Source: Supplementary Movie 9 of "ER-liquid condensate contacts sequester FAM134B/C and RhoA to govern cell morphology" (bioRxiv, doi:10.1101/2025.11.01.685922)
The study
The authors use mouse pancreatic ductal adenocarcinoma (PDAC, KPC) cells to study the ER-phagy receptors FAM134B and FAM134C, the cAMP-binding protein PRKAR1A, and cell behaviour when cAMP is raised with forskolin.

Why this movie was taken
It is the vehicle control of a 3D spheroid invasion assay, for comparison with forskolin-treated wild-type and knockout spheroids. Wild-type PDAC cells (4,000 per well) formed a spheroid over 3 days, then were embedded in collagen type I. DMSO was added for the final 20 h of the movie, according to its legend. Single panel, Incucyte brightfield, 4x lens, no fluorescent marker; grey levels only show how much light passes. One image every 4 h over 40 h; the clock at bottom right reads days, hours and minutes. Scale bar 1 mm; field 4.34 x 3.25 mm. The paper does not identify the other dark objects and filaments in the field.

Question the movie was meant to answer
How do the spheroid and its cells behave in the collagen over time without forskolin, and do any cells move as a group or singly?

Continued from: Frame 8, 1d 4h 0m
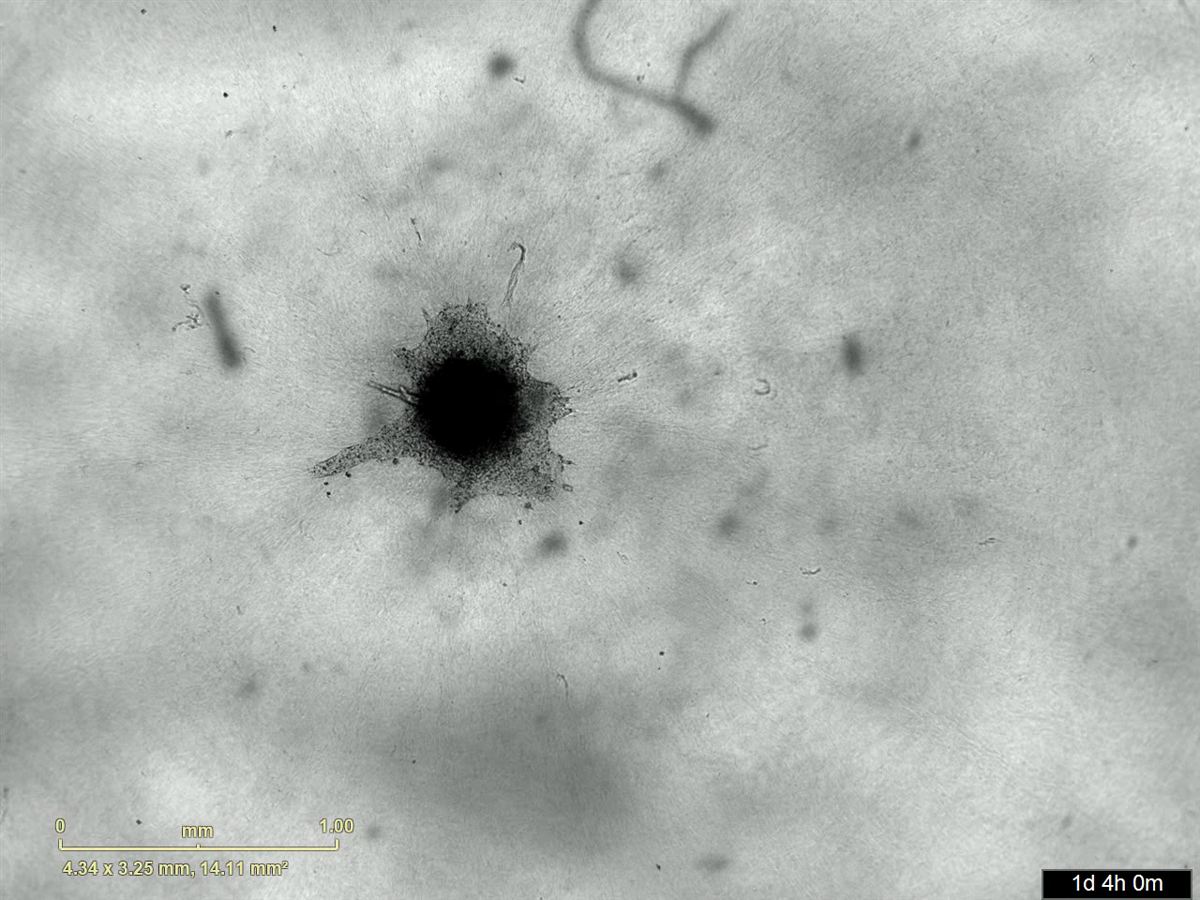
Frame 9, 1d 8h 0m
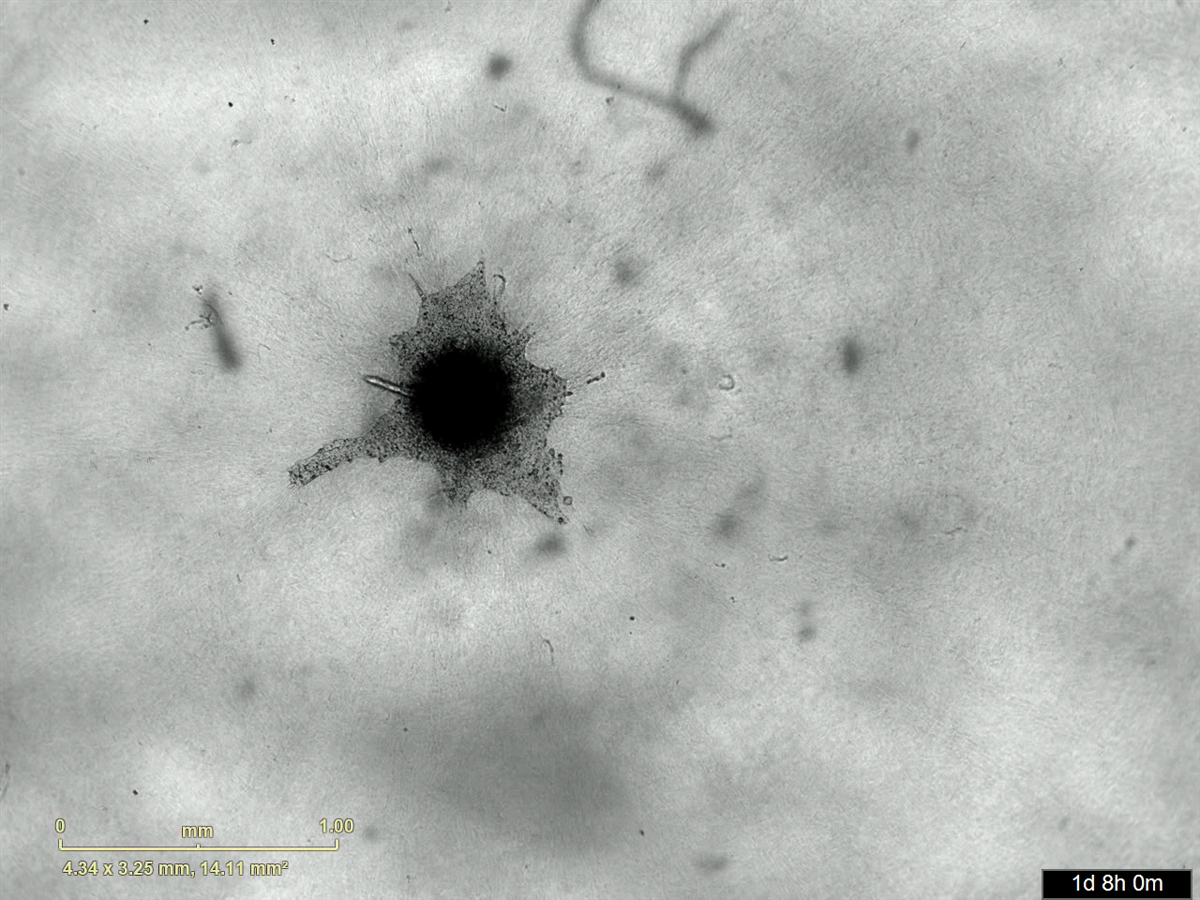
The PDAC cells are now invading as three connected fronts instead of mainly one. The upper dome has become a wedge with a pointed leading corner, its reach beyond the dense body growing from about 0.18 to 0.3 mm (30 µm/h). The lower corner lobe has drawn out from about 0.28 to 0.4 mm. The long strand is slower, reaching roughly 0.5 mm at about 20 µm/h. Its tapered tip is now blunt, so several cells may share the lead. The lower spike and debris-flank margin barely advanced. The sheets' concave edges still fit tension shared across joined cells.

The cells also keep contracting the collagen: sharp fragments moved mostly 0.1-0.16 mm inward, and the hooked fragment now lies against the upper wedge, which hides its forked tail.

The smooth paired process now looks like one rod and moved with the spheroid without lengthening, weakening its reading as invading cells. Dark rounded bodies line the lower lobe. Two fragments that lay just outside this lobe at 28 h are no longer separate from it, so gathered debris probably accounts for some of them, though loosening cells remain possible. No cell has clearly escaped, 12 h after nominal DMSO.

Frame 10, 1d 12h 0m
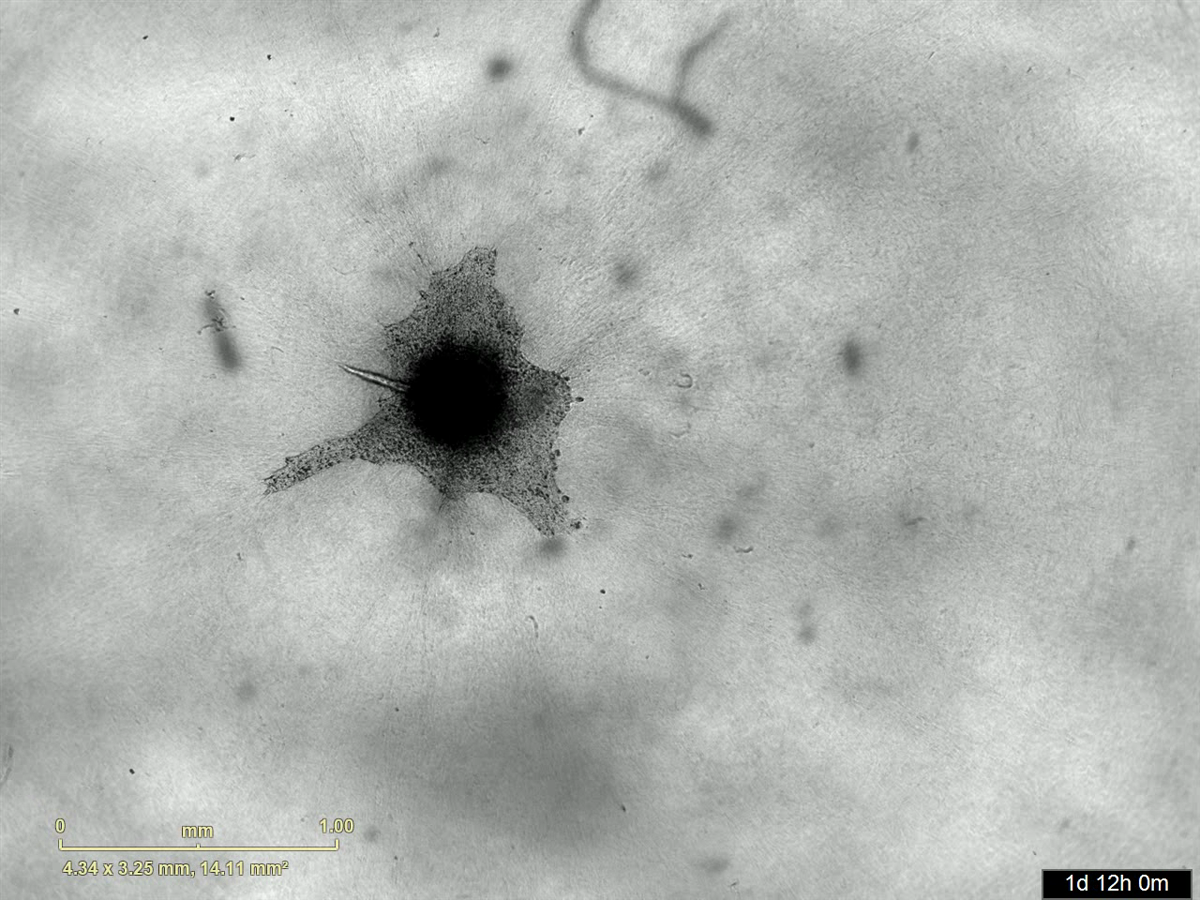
The PDAC cells are still invading collectively, and two of the three fronts are now broadening more than lengthening. The upper wedge adds only about 0.05 mm of reach, but its pointed corner has become a blunt, toothed crown, so followers have probably caught up with the leader. Its cells have also covered the hooked fragment that lay beside it. The lower lobe widens at its end but stays near 0.4 mm. Only the long strand keeps its pace, reaching about 0.57 mm at roughly 20 µm/h, with small spikes at its tip.

Contraction persists unevenly: fragments to the right and below moved in 0.11-0.15 mm, those far to the left about 0.05 mm. Fibre-like lines now fan from the stalled lower spike, suggesting that cells can pull without advancing.

The smooth rod has lengthened by about 0.06-0.08 mm and sharpened against the inward-moving gel. Cellular outgrowth, an inert fibre emerging from the spheroid and refocusing are all possible. Most dots stay at the lower lobe's edge. One dark body lies just off the side of its tip, where a gel fragment was being drawn in, so it is not clearly an escaping cell. One body also protrudes from the debris-flank margin but still touches it, 16 h after nominal DMSO.

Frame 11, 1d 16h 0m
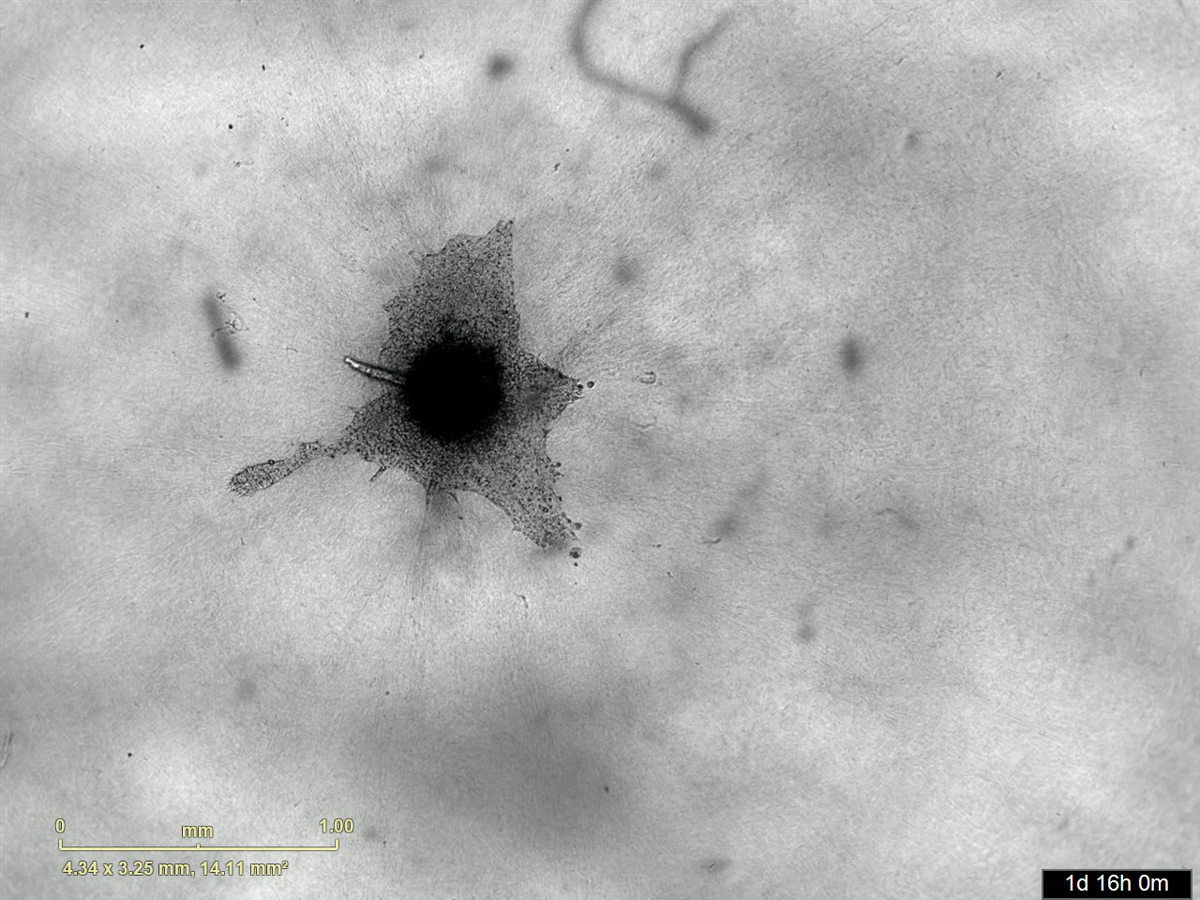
The PDAC cells end the movie still invading as joined groups, with all three fronts lengthening again. The long strand now reaches about 0.68 mm beyond the dense body (30 µm/h), while the upper wedge and lower lobe each gained roughly 0.1 mm. The strand has become a broad club on a neck that narrowed from roughly 0.1 to 0.04 mm, so its leading cells are probably outrunning their followers, though the cluster remains attached.

The debris-flank margin has also sharpened into a point. One round body there sits just ahead of the front, and another lies beyond the tip of the lower lobe. Bodies already lay against or just beside both fronts at 36 h. If these are the same ones, they moved outward by about 0.05-0.1 mm while nearby gel fragments moved inward by 0.1-0.14 mm. That makes them the best candidates for single-cell escape, but rounded dying cells or gathered debris pushed ahead by the front remain possible, and identity is uncertain at 4 h intervals. Two smaller dots beyond the lower lobe are fragments carried in by the gel.

Contraction persists, and fibre-like lines fan more densely from the stalled lower spike. The smooth rod stopped lengthening and shows refractile walls, again favouring an inert fibre. With DMSO, wild-type invasion remains predominantly collective.

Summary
Wild-type PDAC cells remodelled the collagen first, then invaded it as joined groups. By 4 h the lobed spheroid had rounded and compacted from about 0.45 to 0.38 mm, while embedded fragments up to about 1 mm away moved inward. Cell traction, probably through integrins and actomyosin, best explains this, and it continued to the end. A taut rim appeared at 8 h and a ragged fringe at 12 h. These became broad lobes by 16 h and a few multicellular strands by 20 h, when DMSO was nominally due. Invasion continued afterward without an obvious break. By 32 h three fronts dominated, and by 40 h the longest strand reached about 0.68 mm beyond the dense body, at roughly 20-30 µm/h. Leaders on aligned collagen, with followers held by cell-cell adhesion, would explain these pointed tips, widening bases and concave edges, but neither adhesion nor proteolysis was measured. Cell division may have fed the outgrowth.

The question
Without forskolin, the cells contract the collagen and then move predominantly as groups. The movie answers the collective part clearly: connected lobes and strands appear at 20 h, broaden by 32 h and remain attached at 40 h. Single-cell escape is at most rare. Two round bodies lie just beyond the debris-flank point and the lower lobe at 40 h, but similar bodies already sat at both fronts at 36 h, and they could be escaping cells, dying cells or gathered debris; 4 h intervals and no cell label prevent tracking. Earlier loose dots were largely carried inward by the gel. In the forskolin-treated wild-type companion movie, dozens of separate round and teardrop-shaped cells surround the spheroid, so scattering is recognisable in this assay and is absent here. That scattering is already visible at 16 h, before the nominal addition at 20 h, so either the dosing time on the clock is uncertain or the spheroids differed beforehand. With one spheroid per movie, the contrast cannot be credited to forskolin alone.

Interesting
1. Fragments more than 1.5 mm away moved inward before strands formed, typically by 0.06-0.11 mm per 4 h after the first interval. Around the smaller, forskolin-treated Prkar1a-knockout spheroid most moved only about 0.01-0.03 mm, so generic gel settling probably adds little. In the other two forskolin wells inward motion was also slower after 20 h (mostly 0.04 mm or less per 4 h), which would fit cAMP relaxing actomyosin, but spheroids and timing differ. Collagen contraction also precedes invasion around CT26 colon carcinoma spheroids, where cutting the tensed collagen reduced invasion (PMC4896628). Confidence is high for the pulling and low for its causal role here. Bead tracking, with blebbistatin added before or after alignment, would test it.

2. The lower spike stalled after about 24 h, yet fibre-like lines fanned from it at 36-40 h. Its cells may pull without advancing, perhaps because they lack matrix-cutting activity or leader identity. Confidence is moderate for the pattern and low for the cause. Local laser cuts, traction mapping and MT1-MMP imaging could distinguish these.

3. The long strand ended as a broad club on a neck that narrowed from roughly 0.1 to 0.04 mm in the last 4 h. Its leading cluster may be outrunning its followers and could eventually detach as a group; no detachment was seen. Confidence in the shape is high, in its meaning low. Longer, faster imaging with labelled nuclei and E-cadherin would show whether the neck thins and breaks or refills.

